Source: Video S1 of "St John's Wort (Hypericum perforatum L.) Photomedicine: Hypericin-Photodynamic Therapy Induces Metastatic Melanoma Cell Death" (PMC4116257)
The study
The authors give cultured human melanoma cells hypericin, a red-fluorescent, light-activated compound from St John's Wort, activate it with light, and study where it sits in the cell and how the cells respond.

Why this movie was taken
To follow mitochondria live while hypericin is activated on the microscope. The cells are 501mel, an unpigmented human melanoma line, given 3 µM hypericin for 4 h; a vehicle-treated control was filmed separately. Green: OTC-GFP, a mitochondrial matrix marker, transiently transfected, so not every cell is green. Blue: Hoechst, nuclei. Panels: green (top left), transmitted light (top right), blue (bottom left), merge (bottom right). The caption gives hypericin as red, but no red signal is evident in the frames supplied. The red outline marks the region bleached with 561 nm light to activate hypericin, set after scan 25 of 50 (50 iterations). Live confocal, 50 frames; the printed clock runs 0.00 to 7.83 min (the methods state 2 s intervals, which does not match). Scale bar 20 µm.

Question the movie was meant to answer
Does the appearance of the mitochondria change during the recording, and if so how, when and where relative to the outlined region?

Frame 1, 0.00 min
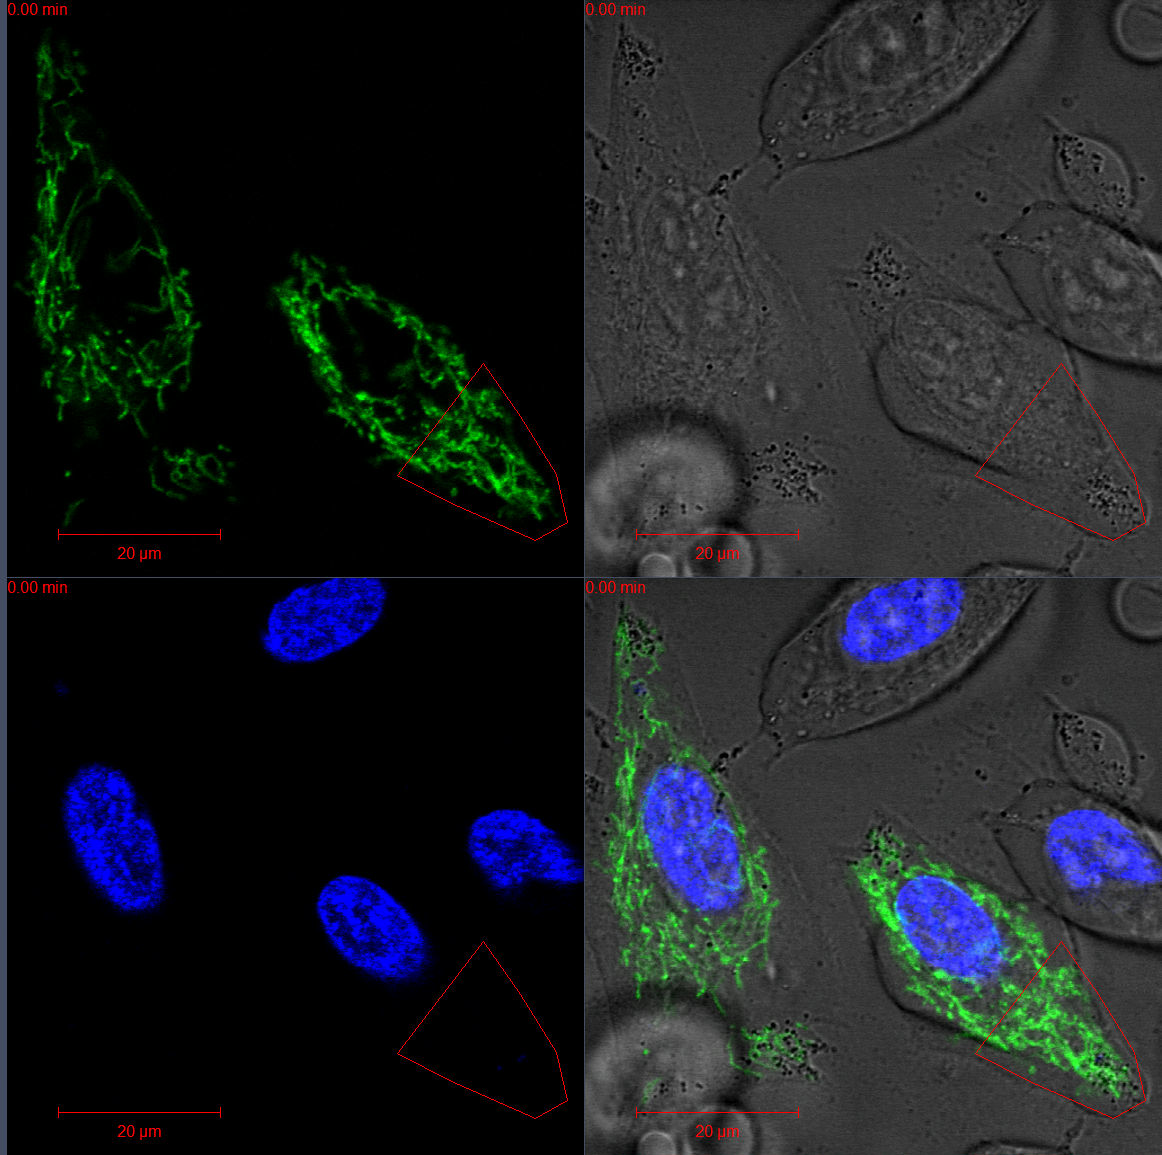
These human melanoma cells carry hypericin, a photosensitiser that is largely harmless in the dark but, when excited, is known to generate singlet oxygen and other oxidants that act close to where they form. OTC-GFP fills the mitochondrial matrix, so it reports mitochondrial shape and continuity but not membrane potential directly. Mitochondria normally balance fusion against fission and move along microtubules; oxidative damage can tip them toward fragmentation or swelling.

The experiment will excite hypericin in one tapering end of a transfected cell, away from its nucleus. The rest of that cell can show whether damage spreads, and the second well-labelled cell serves as an unirradiated neighbour, though both also receive ordinary imaging light.

Before activation, both cells keep mostly tubular mitochondria that surround the nucleus and reach into the processes. The target cell's network is denser, but its threads look similar inside and outside the outline, so hypericin loading has not obviously fragmented it. The Hoechst-stained nuclei are not shrunken or broken up, and most cells remain spread; one rounded neighbour may be dividing or detaching. Dark granules cluster at several cell tips, probably vesicles or immature melanosomes, including inside the target region.

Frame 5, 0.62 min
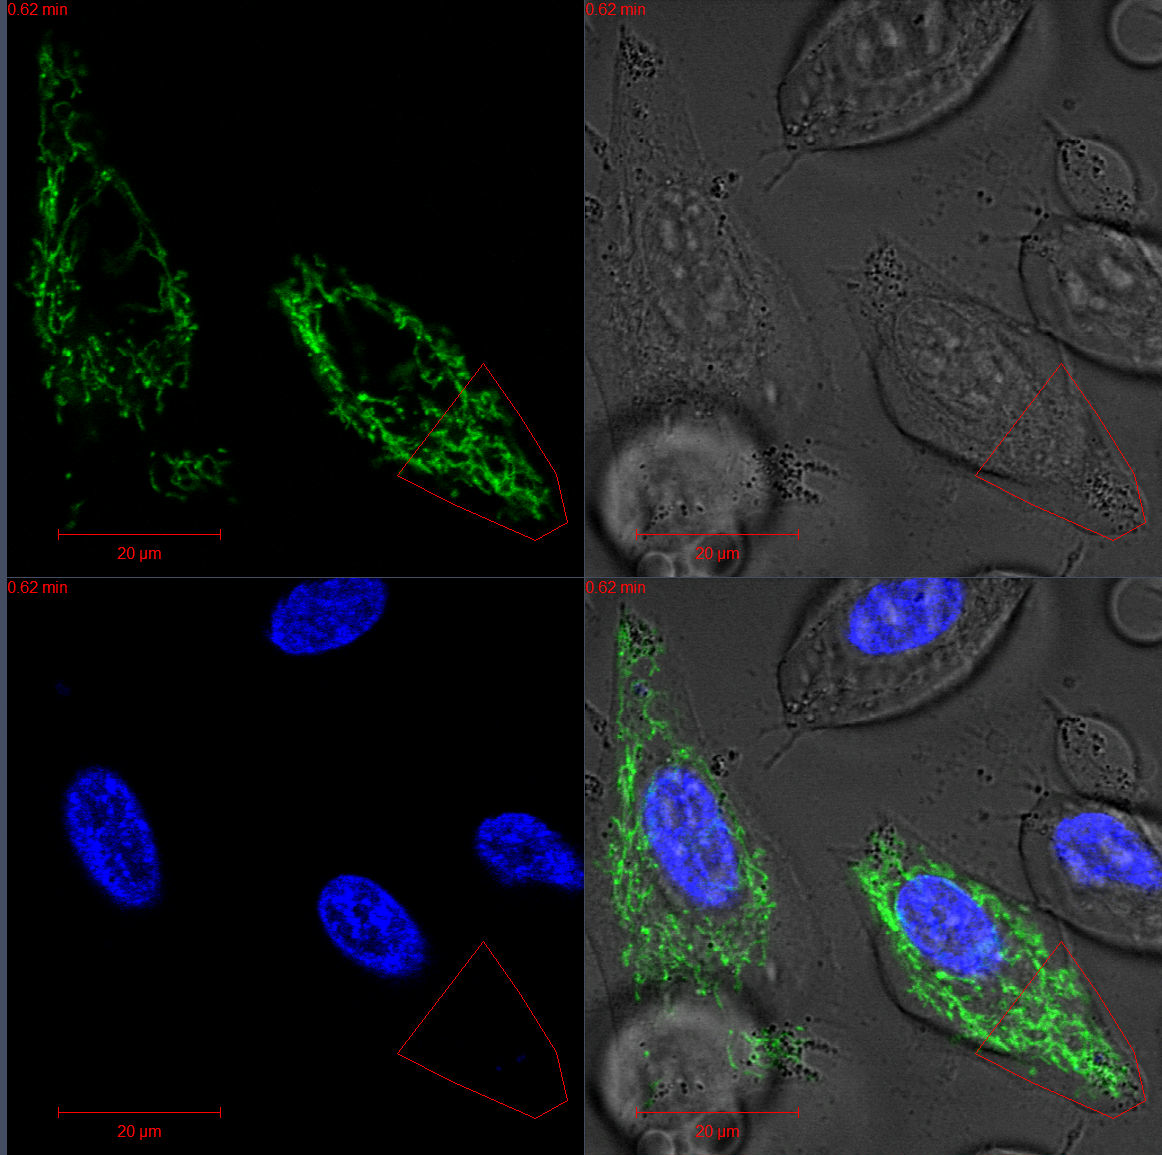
The target cell has not yet received its 561 nm pulse, so this interval still shows baseline behaviour. Its mitochondria remain long and connected both inside and outside the outline. A few tubules bend and shift slightly, as expected from motor-driven movement and ongoing fusion and fission. The labelled neighbour looks much the same, so neither network shows clear fragmentation or swelling.

Unlabelled cells change more. The upper cell draws in its pointed end, leaving a thin strand that is probably a retraction fibre still stuck to the dish, and the cell beside the target pulls back its facing edge by a few micrometres. The rounded cell spreads or shifts toward the granule-rich process beside it. Actomyosin contraction and loosening adhesions probably drive the retractions. They could be ordinary motility, or an early response to hypericin excited by the imaging light across the field. Later retraction therefore cannot be credited to the pulse alone.

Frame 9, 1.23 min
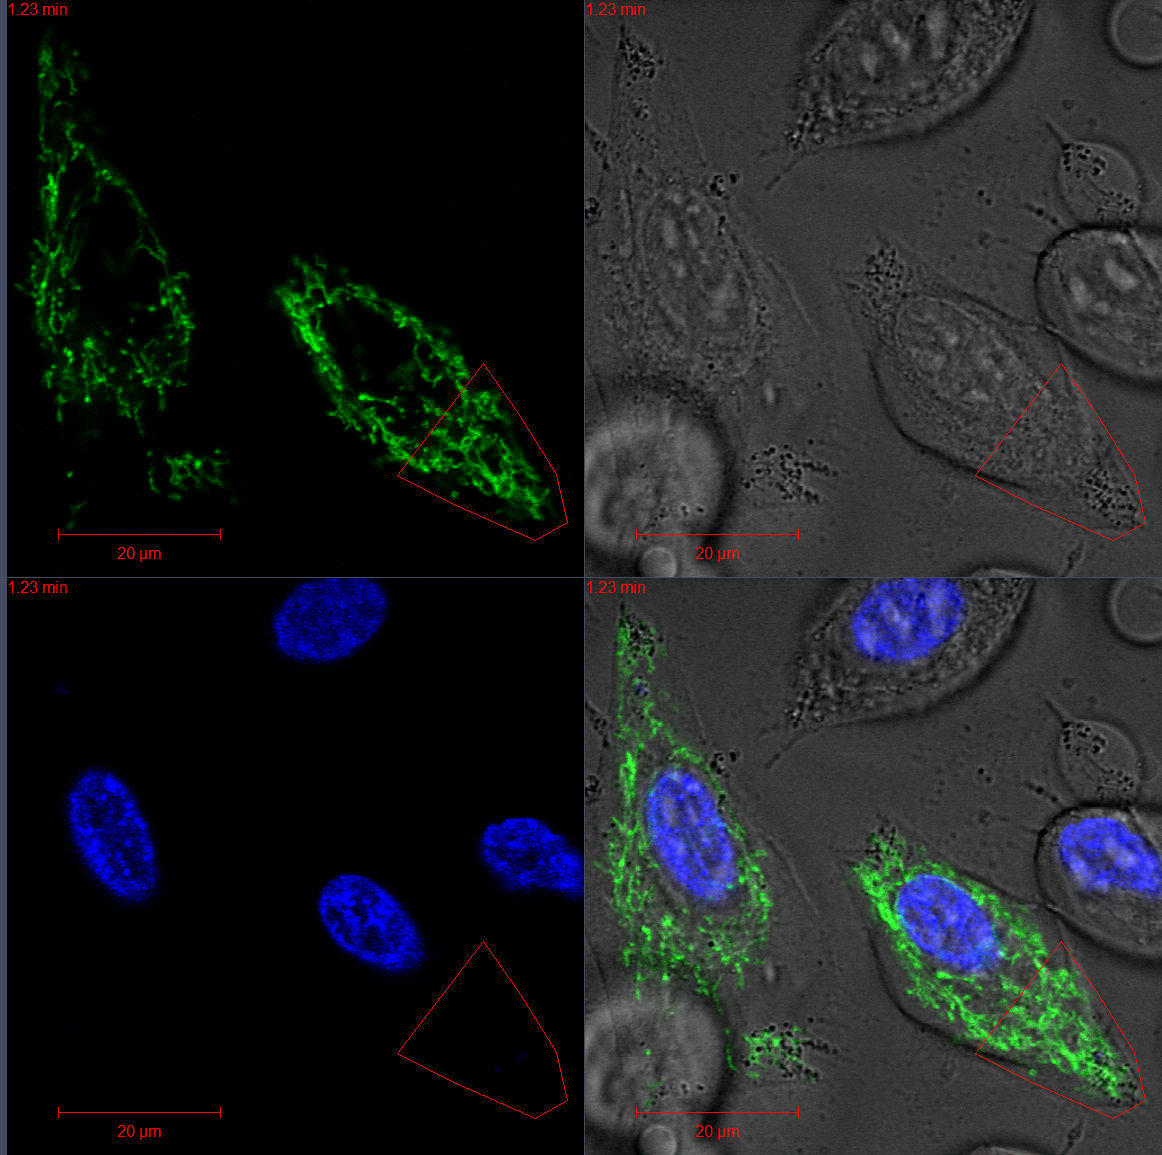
The target cell, still before its pulse, keeps long, linked mitochondria both inside and outside the outline, with only small bends and shifts. In the labelled neighbour, the mitochondria below the nucleus begin to look shorter and more beaded. This may be early fission or swelling from hypericin excited by imaging light, but tubules tilting out of the thin optical section would look similar. The granule-rich process beside the rounded cell keeps its OTC-GFP mitochondria and stays in place, and a tubule present since the start still points toward it from below the neighbour's nucleus, so the process probably belongs to that cell.

The unlabelled cells keep remodelling. The rounded cell reverses its earlier shift and withdraws several micrometres, and the cell beside the target rounds further, its edge now about 3.5 µm behind its starting position, leaving retraction fibres. The upper cell changes abruptly. Its tip draws in until 1.08 min, then by the next scan slips outward by about 1 µm, while its side margin loses its sharp shadow and its whole visible cytoplasm turns coarse. Other cells do not jump at that scan, so a focus shift is unlikely to explain it. The cell has probably lost contractile tension and flattened, perhaps because its surface membrane has failed, though nothing here reports membrane integrity. Contraction before the pulse is thus widespread.

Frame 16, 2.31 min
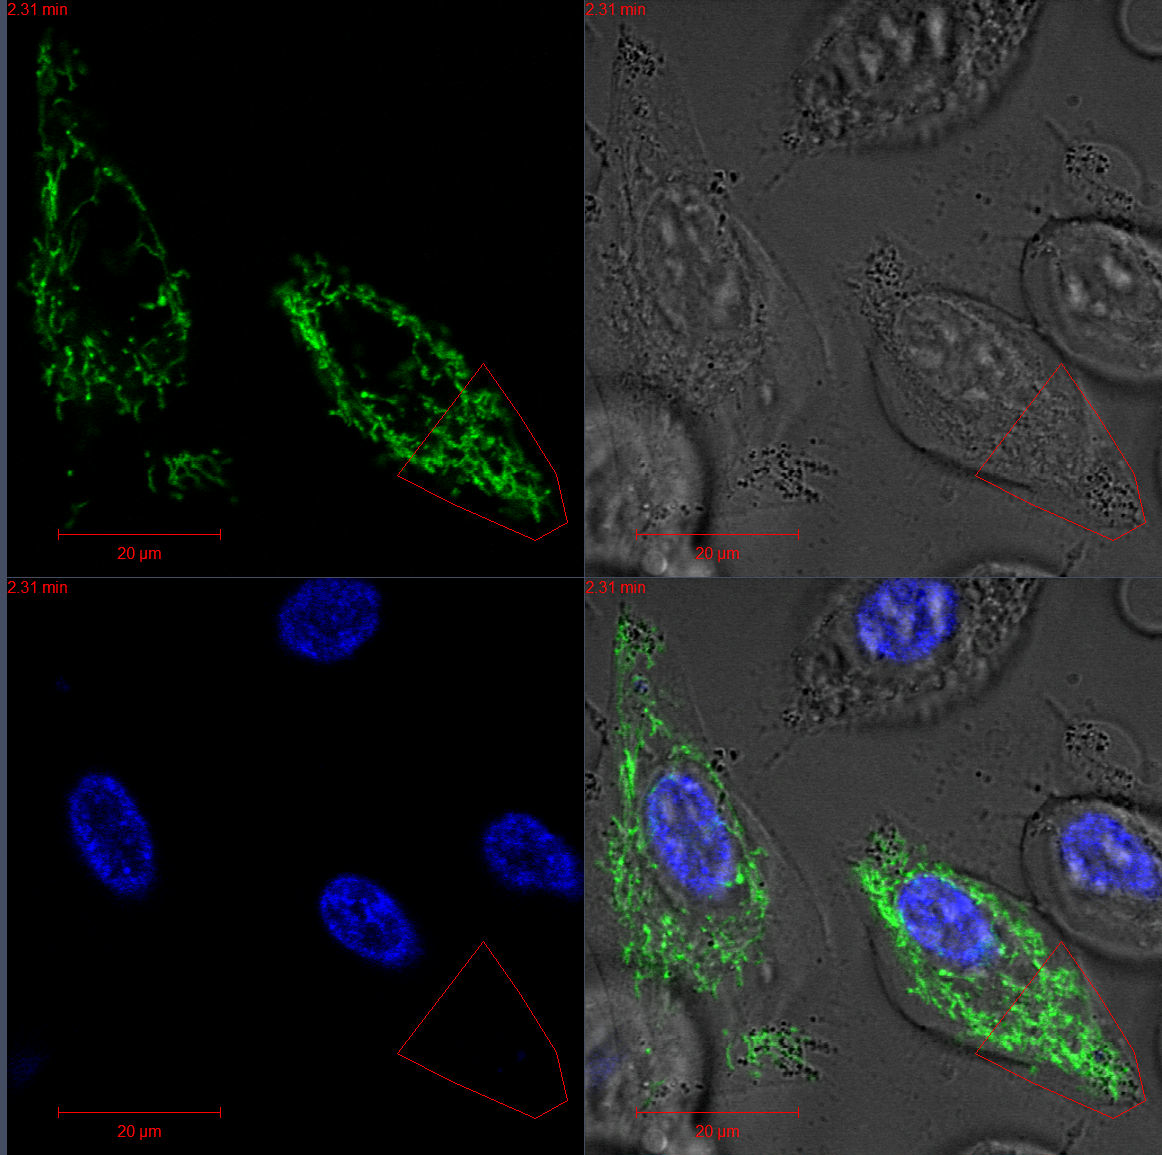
The target cell is still in its baseline phase, and its mitochondria change only slightly. Their threads become a little less aligned on both sides of the outline, without a measurable increase in tubule width, and many remain linked. Because the change is not confined to the future bleach region, it could be mild remodelling under imaging light in a hypericin-loaded cell, though a small focus drift could contribute.

In the labelled neighbour, the mitochondria below the nucleus resolve as short tubules rather than increasingly beaded ones, so progressive swelling there is less likely. A compact bright mitochondrion appears beside the nucleus late in the interval, and the strand pointing toward the granule-rich process shortens.

The unlabelled cells now diverge. The upper cell stops moving once its tip has slipped outward, while its cytoplasm stays coarse, perhaps through vacuolation, so it looks arrested rather than still contracting. The cell beside the target ends its retraction at 1.39 min and then reverses, its edge advancing about 2 µm by 2.3 min and opening a wider clear margin. That fits released tension or swelling better than slow crawling, because most of the advance comes within half a minute. The rounded cell withdraws further as faint Hoechst signal enters the section, probably its nucleus settling toward the dish, though focus drift would also bring it in.

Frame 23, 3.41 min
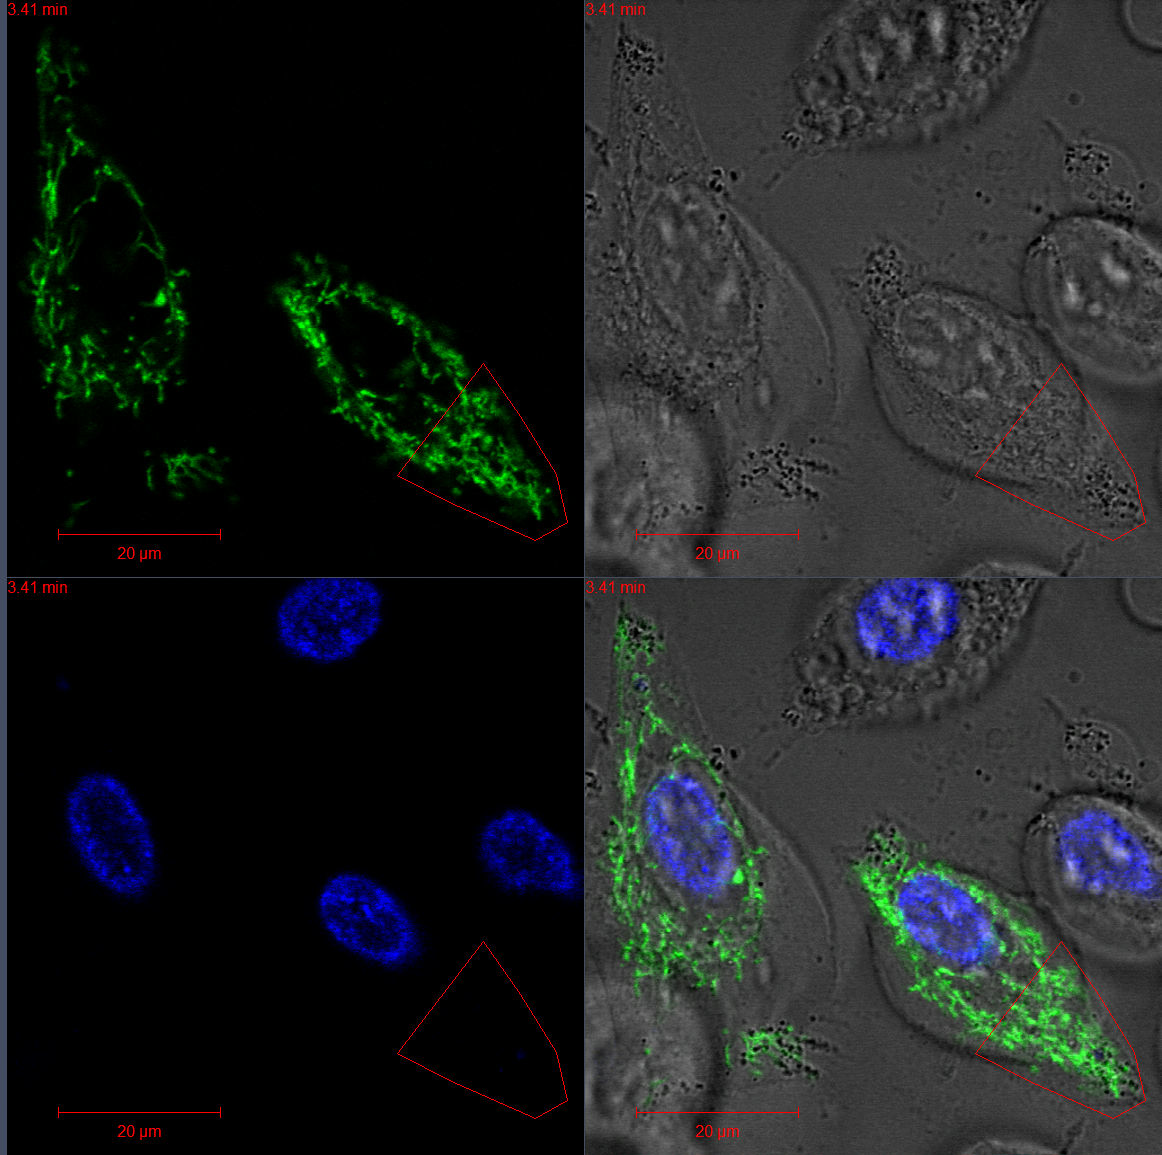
The target cell, still a couple of scans short of its pulse, keeps a dense, partly linked OTC-GFP network on both sides of the outline. Tubule width does not rise, but threads look slightly shorter and more broken, and one rounded body a little over 1 µm across appears inside the outline. A little fragmentation and isolated swelling are therefore already under way before activation, perhaps from hypericin excited by imaging light, but no collapse has begun.

In the labelled neighbour, the compact mitochondrion beside the nucleus becomes a larger, rounded body about 1–2 µm across and persists, while nearby mitochondria stay tubular. It is probably one swollen or curled mitochondrion, or a small cluster, rather than a cell-wide collapse. This cell's thin lamella, on the side facing the target, gains a smoother, more continuous curved border, probably as actin-driven spreading or ruffling thickens the edge, though a focus shift could sharpen it.

The upper cell stays still, with rounded, vacuole-like bodies behind its tip. The cell beside the target holds the margin it regained. The rounded cell's faint Hoechst signal disappears at once, making a settling nucleus less likely than a brief focus shift.

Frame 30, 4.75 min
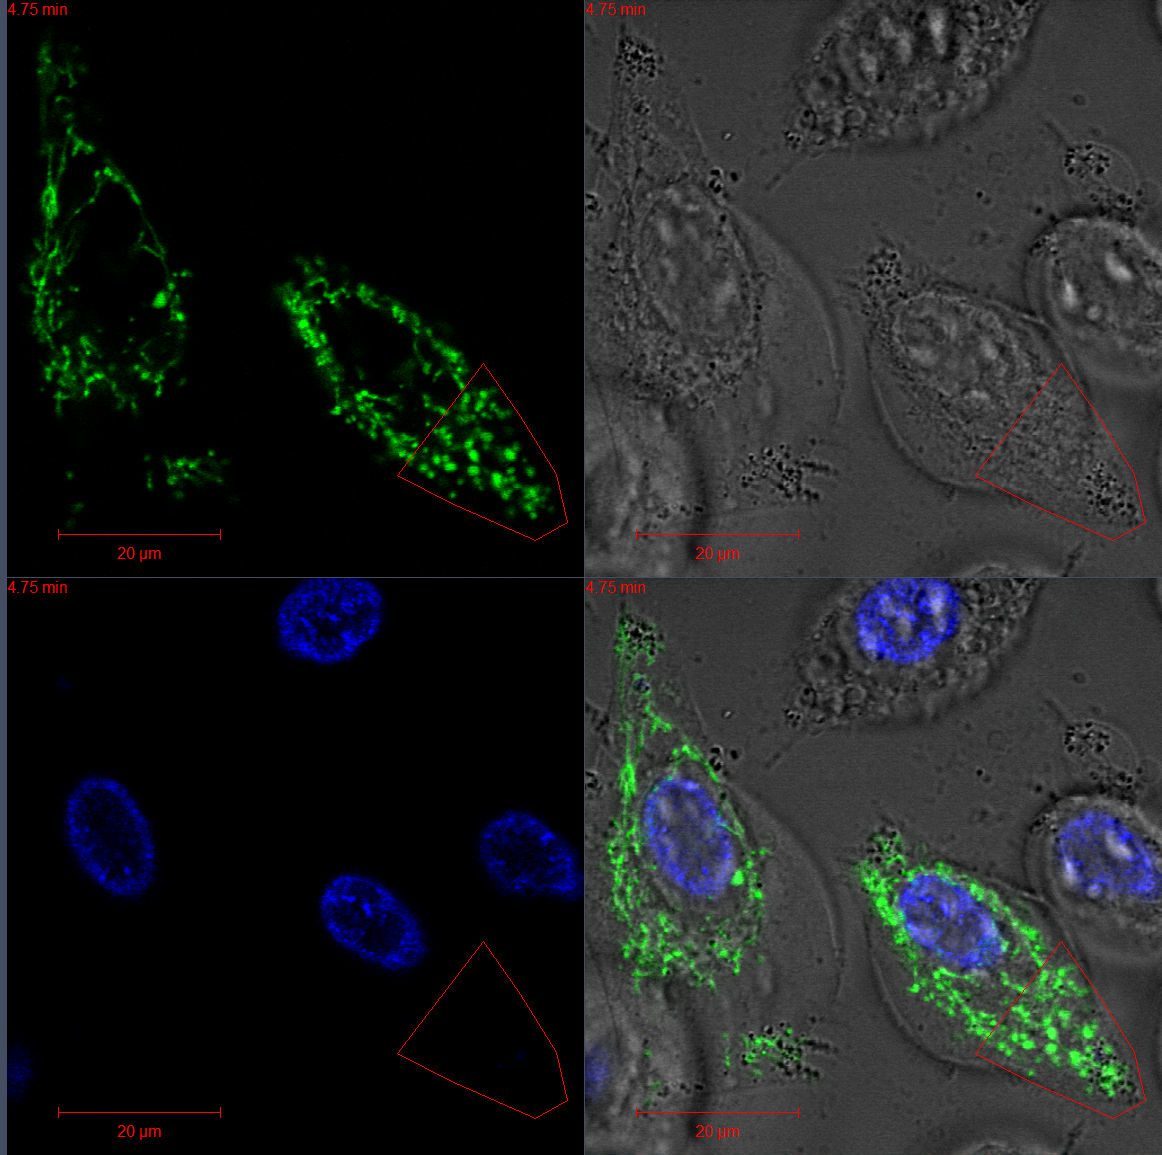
The activated end of the target cell loses its mitochondrial network. Its tubules are still linked at scan 25 (3.72 min), already thicker at 4.13 min, the first scan after the pulse, breaking up by 4.29 min, and mostly separate rounded bodies about 1.3 µm across by 4.75 min. Hypericin-derived oxidants probably damage the inner membrane, collapsing its potential and letting the matrix swell. The tubules need not divide: uncoupled mitochondria in other cells shorten into globules within minutes without fission (PMC5762872). OTC-GFP in this end falls only about 10%, so most bodies have kept their matrix, though potential itself is not measured.

Outside the outline, the same cell's mitochondria become slightly shorter and more beaded but hardly widen. That could be spreading stress, scattered light or continued imaging damage. The labelled neighbour keeps long tubules beside its nucleus, with mild shortening below it and in the granule-rich process.

The target cell's shape responds too: its side margin near the outline moves outward by about 1 µm between 3.72 and 4.75 min, faster than its slow earlier advance, perhaps as the cell swells or its edge relaxes, while the irradiated tip hardly retracts. In the separately filmed vehicle control, given the same kind of pulse, mitochondria inside the outline stay tubular, so light alone is unlikely to cause this rounding.

